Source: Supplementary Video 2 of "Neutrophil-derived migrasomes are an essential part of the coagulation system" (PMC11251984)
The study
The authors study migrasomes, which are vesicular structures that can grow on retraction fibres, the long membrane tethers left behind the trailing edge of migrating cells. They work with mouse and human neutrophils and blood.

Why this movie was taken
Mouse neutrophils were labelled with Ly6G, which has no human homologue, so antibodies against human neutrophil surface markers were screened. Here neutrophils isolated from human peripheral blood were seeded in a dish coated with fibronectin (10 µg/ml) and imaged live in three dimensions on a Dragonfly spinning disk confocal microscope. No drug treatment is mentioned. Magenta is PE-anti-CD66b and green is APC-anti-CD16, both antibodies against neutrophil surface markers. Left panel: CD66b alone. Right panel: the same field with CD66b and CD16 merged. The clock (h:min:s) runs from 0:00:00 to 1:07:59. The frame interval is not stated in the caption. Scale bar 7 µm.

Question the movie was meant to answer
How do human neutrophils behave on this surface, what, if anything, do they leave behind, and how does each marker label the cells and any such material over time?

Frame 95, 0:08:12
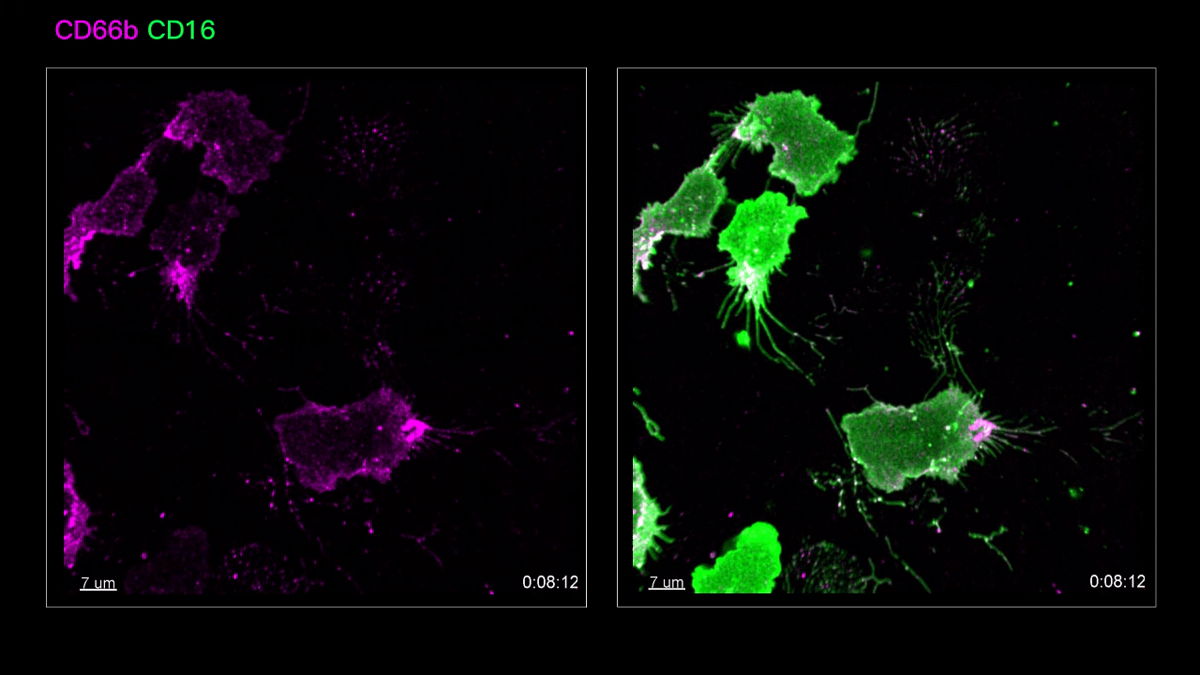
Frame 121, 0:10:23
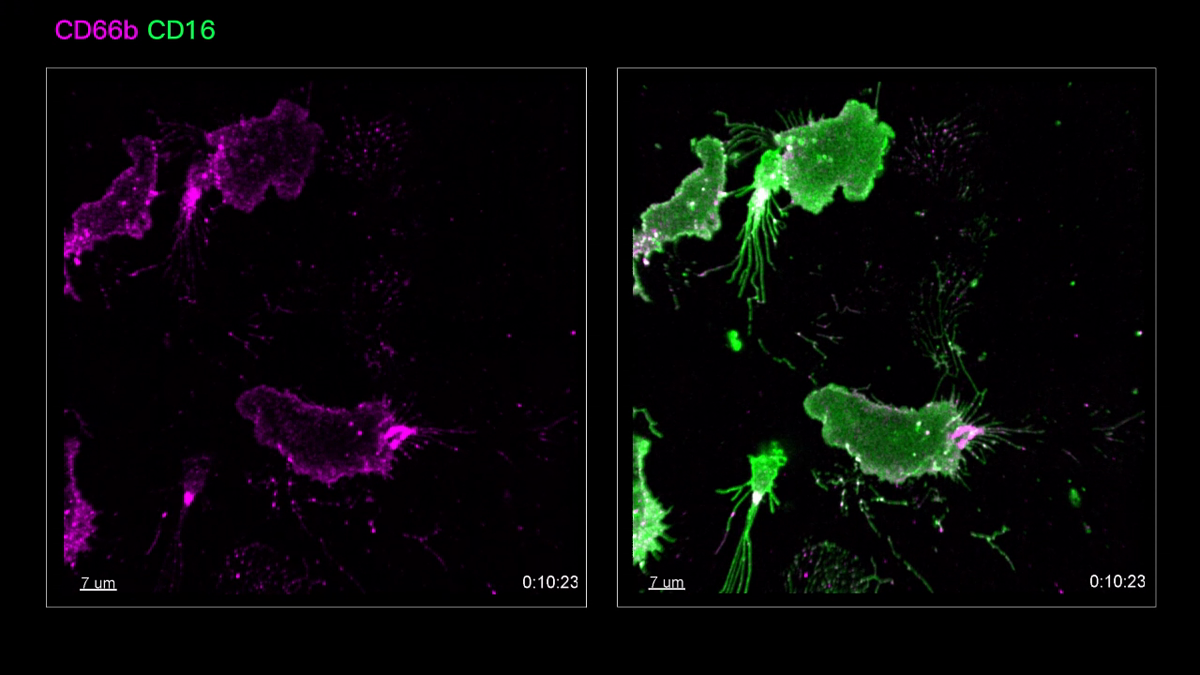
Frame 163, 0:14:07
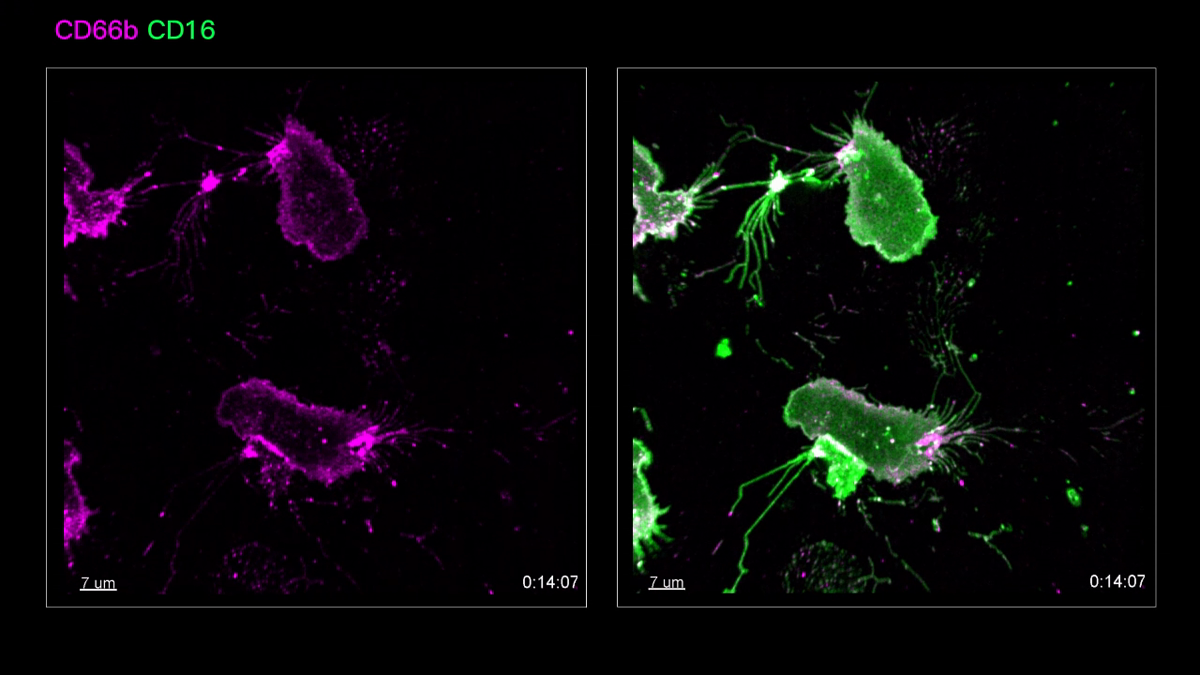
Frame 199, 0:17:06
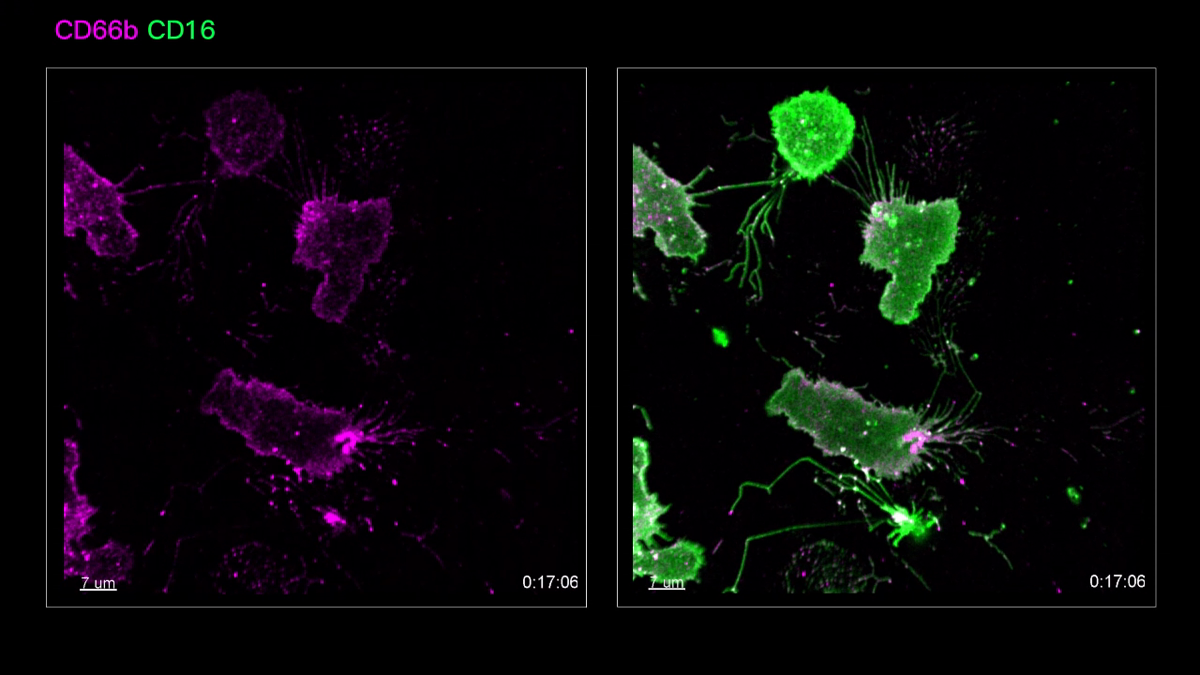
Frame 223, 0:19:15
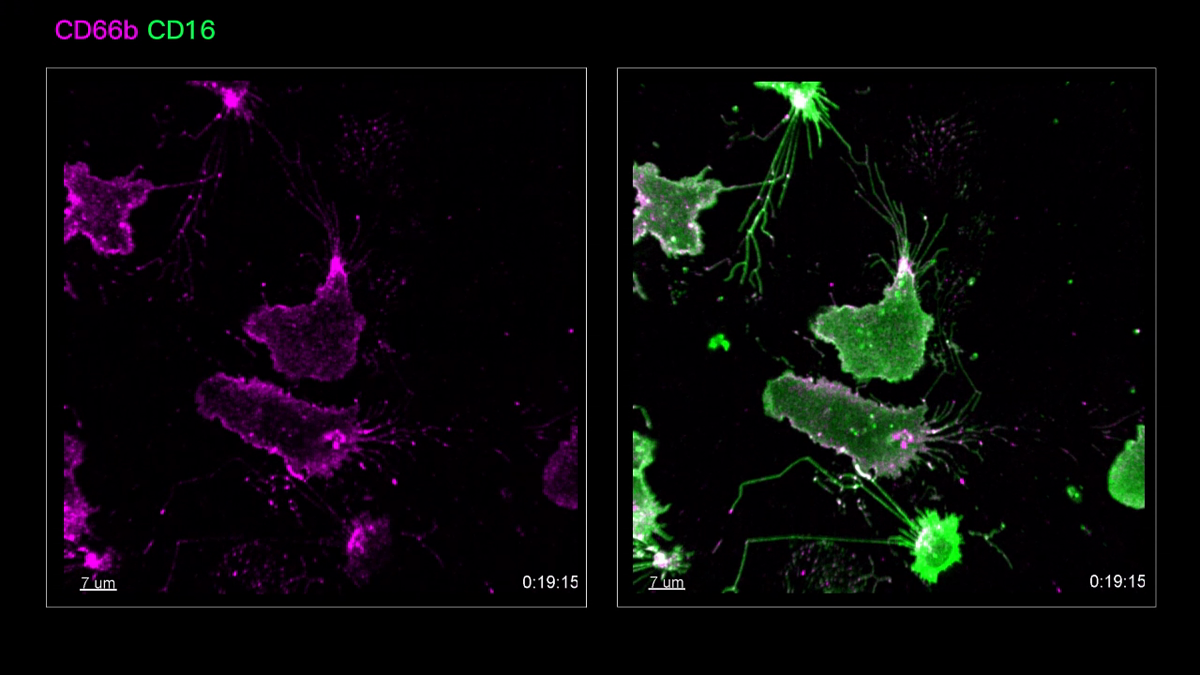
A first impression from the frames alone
A CD16-rich body on the substrate probably survives being overrun by two neutrophils and re-emerges as the 'seam fragment' on their fibres. Frames: a CD16-rich, CD66b-poor body about 3 µm across stays within a few µm from 0:08:12 to 0:25:05. The two advancing fronts then cover it. At 0:29:24 and 0:30:50 a CD16-rich spot lies in the seam within roughly 5 µm of the same place. At 0:32:56 and 0:34:24 an elongated CD16-rich fragment is exposed there as the rears separate. It is then dragged with the right-hand cell's rear fibres. The notes treated the loss of the body and the appearance of the fragment as separate events; the matching place and marker ratio suggest one object. Inference: the body was passed between or under the cells, not ingested, then snagged on retraction fibres. Material captured this way could be mistaken for a migrasome or for membrane torn from the contact.

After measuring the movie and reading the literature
A loose fragment probably swept onto neutrophil fibres
In one event, a small CD16-bright, nearly CD66b-free body lying on the dish was run into by a crawling neutrophil and disappeared where two cells met, and a similar body appeared about 4 µm away and then hung on their trailing fibres; it is probably the same object, but a two-image gap leaves that, and whether it was briefly swallowed, unproven.

Two tests that would settle this could not be run. Raw z-stacks would show whether the object was swallowed, and faster imaging would show whether it is one object. What follows rests on one event in one movie.

A small body is present on bare fibronectin by 0:08:12 and stays for about 17 minutes. It is bright for CD16, nearly free of CD66b, 3-5 µm long and changes shape. At about 0:26 the central neutrophil's front touches it, and part of it is out of focus. The next image shows only a small CD16-rich patch inside the upper cell's edge; the one after shows nothing distinct. At about 0:28:40 a compact blob lies in the seam between the cells, 4 µm from where the body last lay alone. It is followed in every distinct image to frame 549, first in the seam, then as a fragment joined to both cells' fibres and moving with the central cell's rear. A CD16-bright cell then merges with it in view, and it is not seen again.

The reader's observation holds, with a shorter gap. The claimed marker match is only partial. While the fragment overlaps cells and fibres it does not match. Once clear, its CD66b/CD16 ratio is 0.09-0.10 in four of four images, against 0.02-0.06 for the body in four of four and 0.52-0.59 for the upper cell. So it is not ordinary membrane of the upper cell. But CD16-bright neutrophils, at 0.08-0.10, match it better than the body does, so a different fragment from such a cell remains possible. It is also about 1.4 times larger, and the upper cell carried other CD16-rich patches of similar size.

I put one object at 70%: 46% never ingested, 24% briefly pocketed. A cell-derived fragment gets 15%, another fragment 13%, artefact 2%.

Fig. 6a of the paper displays the fragment in the CD16 row at 0:35:08 and 0:40:56, unmarked. The paper says CD16 fades from migrasomes while CD66b lasts; this fragment is the reverse, which argues against a migrasome.

Rearward carriage is known: human neutrophils move bacteria from pseudopod to uropod without engulfing them (PMC3174955). What remains new, if identity holds, is the cargo, the seam and the attachment to fibres. The other movie cannot test it. Its use is as a caution that a bright body on these fibres may have been picked up; how often is unknown.

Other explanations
(1) Same object but pocketed by the upper or central cell, then released: fits the patch inside the upper cell's edge at 319 and the blank at 327; it reappears in the seam within about 90 s of 319, CD16 still bright. Not excluded. 24%.
(2) Body lost; fragment pinched from a seam cell or swollen on the upper cell's fibre, like a large migrasome: fits its tip joining an upper-cell fibre, larger size and earlier CD16-rich patches on that cell; against, nearly CD66b-free bulk when clear, CD16 still bright about 19 min later, presence before the rears separate. 15%.
(3) Body lost; another fragment, from a CD16-bright neutrophil, landed or rode on the upper cell: fits the 0.08-0.10 ratio match to CD16-bright cells and the upper cell's earlier contact with such a cell (a check and supplied frames). No patch of at least 5 µm² with ratio under 0.25 was found on the upper cell in 12 of 12 images from 215 to 309, but overlap with the cell could hide one. A free body landing there in that window has chance about 0.001, a rough post-hoc figure from 4-10 assumed arrivals. 13%.
(4) Artefact (repeated frames, drift, channel offset): the panels register at r = 0.96, surroundings stay put. 2%.

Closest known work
PMC3174955 (opened) is nearest: human neutrophils meet Neisseria microcolonies at the pseudopod, move them over the plasma membrane to the uropod without engulfing them and carry them away; some are later internalised through the uropod. It also cites coated latex beads carried the same way (those papers not opened). Same: front contact, rearward carriage, ending at the uropod. Left as new, if the identity holds: a CD16+ fragment as cargo, loss and reappearance at a two-cell seam, and attachment to retraction fibres.
PMC11251984 (opened): same movie; fragment visible, not mentioned.
PMC7806483 (neutrophil trails), PMC5116072 (neutrophil vesicles and platelets), PMC11081009 (migrasome classification): search openings only; none describes capture of loose fragments there.

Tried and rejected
Position plus whole-object ratio as proof of identity: fails at 335-439, where overlap gives R/G 0.3-0.6. CD16 conservation: uninformative because of saturation and focus. Wrong panel registrations (580-597 px): CD66b values of a check and left-panel strips of checks discarded, redone at 568 px. Low R/G in a check is biased by its selection rule (it favours CD66b-poor pixels); a check, without that rule, replaces it for composition. Compact CD16 spot as a specific mark: rejected, common on cells. Upper-cell fibres as a reference at the common threshold: only 7 pixels, not usable; at a lower threshold their median R/G is 0.47. Search for a patch already riding on the upper cell: none in 12 of 12 images by a strict rule, but masking makes this weak. Rod at frames 763-799: white, CD66b-positive, a different object.

